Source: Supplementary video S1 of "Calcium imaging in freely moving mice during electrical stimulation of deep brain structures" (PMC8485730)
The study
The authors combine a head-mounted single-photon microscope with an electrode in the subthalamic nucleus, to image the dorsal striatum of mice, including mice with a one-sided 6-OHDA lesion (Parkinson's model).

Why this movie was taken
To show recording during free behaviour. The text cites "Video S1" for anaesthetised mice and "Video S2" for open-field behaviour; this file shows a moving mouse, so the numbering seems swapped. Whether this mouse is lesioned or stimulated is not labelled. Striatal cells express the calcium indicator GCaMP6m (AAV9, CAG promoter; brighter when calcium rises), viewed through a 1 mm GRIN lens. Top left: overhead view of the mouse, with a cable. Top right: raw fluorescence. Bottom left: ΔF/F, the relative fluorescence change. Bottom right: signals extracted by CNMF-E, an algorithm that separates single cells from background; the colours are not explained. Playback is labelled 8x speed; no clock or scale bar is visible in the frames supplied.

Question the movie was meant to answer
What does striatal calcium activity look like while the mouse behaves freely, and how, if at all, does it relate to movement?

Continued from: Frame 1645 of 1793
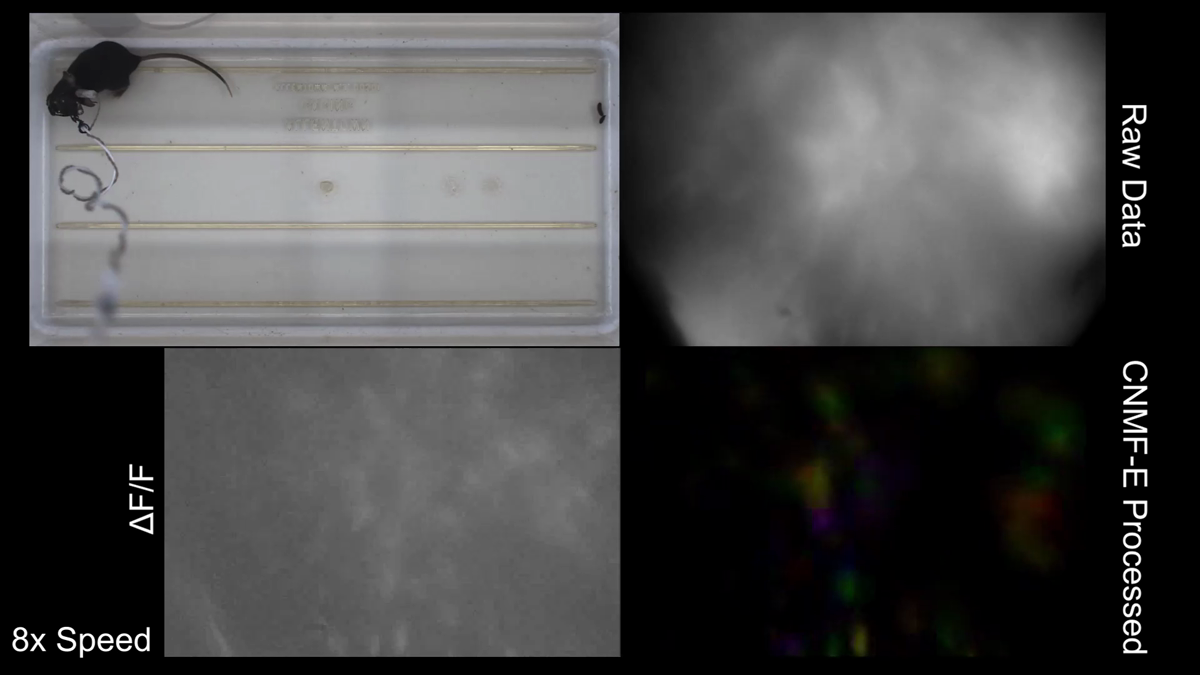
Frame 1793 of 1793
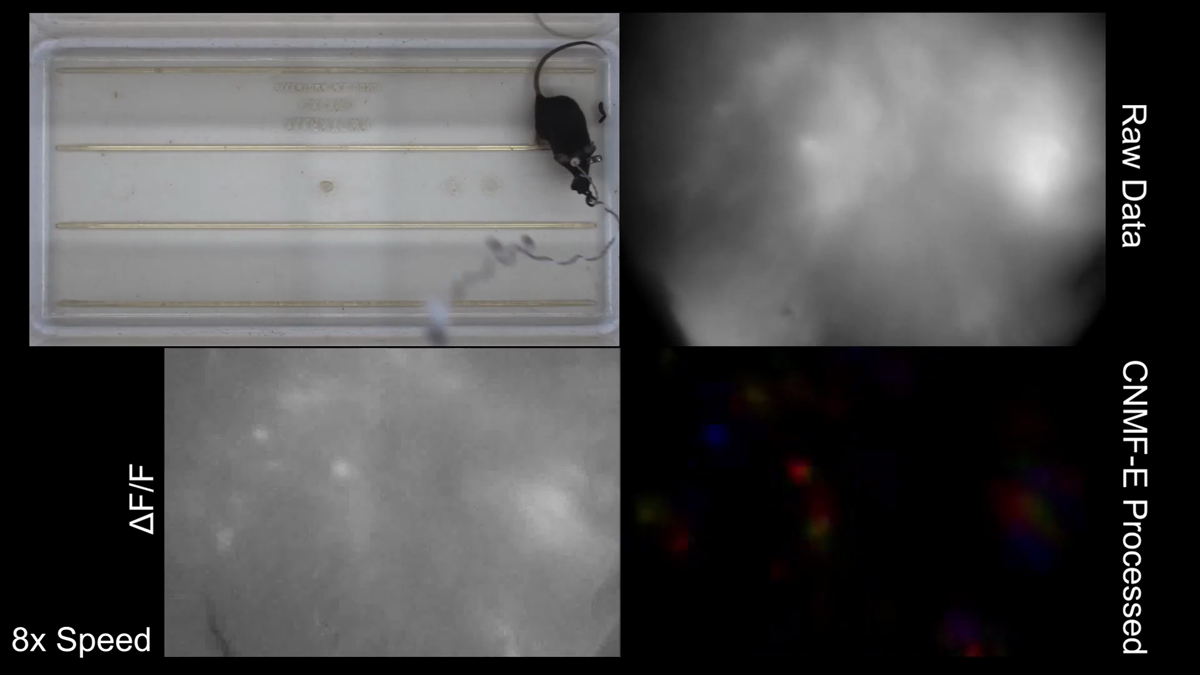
The striatum quiets during another pause, rises strongly just before a run, stays modestly active afterwards and ends in a second strong shared rise after the mouse turns around at the end wall. While the mouse holds its corner pose, the sources fade. Two probable rears, against the end wall and then the long wall, bring only modest glow, so rearing does not always recruit broadly. ΔF/F climbs as the mouse turns away and crosses the floor, and peaks while its body is nearly stationary at the opposite long wall, about to run; it then falls during the run itself. This fits preparation or initiation better than running.

Travel up the end wall brings only modest, partly new CNMF-E sources, which thin out in the corner. The final rise appears once the mouse has reversed. Three compact ΔF/F spots, including the cell that recurs across the movie, and a lateral patch match extracted sources, so cortical and thalamic input has probably recruited another combination of spiny neurons. The edge streak is now dark instead of bright, so a slight tissue shift has occurred, but it has not tracked the glow over the movie.

Across the movie, activity is usually lowest at rest, but no single movement reliably evokes it, and the movie cannot show which leads.

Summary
The dorsal striatum receives cortical and thalamic excitation, shaped by dopamine, and its mostly spiny projection neurons normally fire sparsely. GCaMP6m reports the resulting calcium with lag and slow decay. In this movie, cell activity alternates between near silence and broad recruitment. Brief shared rises occur even in the first corner (frames 1–30). Longer ones accompany turning and crossing the cage (52–73, 340–376), the largest as the mouse crosses the open floor (451). Pauses are quiet (250–337, 559–641, 868–907 and, lowest of all, 1459–1534), broken by brief rises with some head swings (220, 556, 646, 682). Activity then persists through a full tour (709–805). Further strong rises come at the end wall and on an open-floor run (979–997), during a double reversal (1108–1120), during a probable rear and the run after it (1369–1399), at a corner wall (1447–1453), on a sudden turn (1630–1642), before a run (1711) and after the final turn (1793). Input probably selects different ensembles as behaviour changes. Neuropil, out-of-focus cells and perhaps focus change contribute to the shared glow; sideways tissue shift is under one display pixel and does not explain it.

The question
The movie answers partly. Striatal activity in this freely moving mouse consists of compact, cell-sized transients in shifting groups, overlaid on a broad fluctuating glow. It covaries with movement: mean ΔF/F brightness correlates with body speed at 0.48, well outside the range for time-shifted data (about ±0.17), and its median is 79 display grey levels when the body is still against 108 when moving. The relation is loose. Head swings with the body in place can evoke a rise (553–556) or none (637–640), wall-following can be active (709–805) or subdued (1276–1303), and probable rears can be strong (1369–1381) or modest (1690–1693). The best match has ΔF/F about three frames after speed, which indicator lag alone could produce, so causality stays open. The movie cannot show effects of lesion or stimulation.

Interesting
First, one compact cell lights up in the same place, within about two display pixels, at frames 28, 646, 805, 985, 1510, 1585, 1711 and 1793, with different bright partners. One spiny neuron probably joins several ensembles. Confidence is fairly high for the recurrence: display coding stays constant within an event but changes between events at the same place for most sources, so a different coding does not mean a different cell. Footprint matching and coactivity analysis against shuffled data would test the ensembles.

Second, the glow partly separates from extracted sources: at 805 it is high and collapses within three frames, while at 1129 it is low with many sources still lit. Neuropil may carry a network-wide signal distinct from somatic firing. Confidence is low to moderate, because the two signals usually move together (correlation 0.80 with sources about six frames later) and sources fade over about 18 frames, so much of the separation is decay. Focus, blood flow and background removal could also contribute. A calcium-independent reference channel and soma-targeted GCaMP would test this.

Third, single cells brighten before broader rises (643–646 and 1099–1108). They may mark early recruitment or respond to small movements. Confidence is low, with two examples, and both cells also fire at other times. Aligning many full-rate events to head acceleration would test whether the same cells consistently lead.

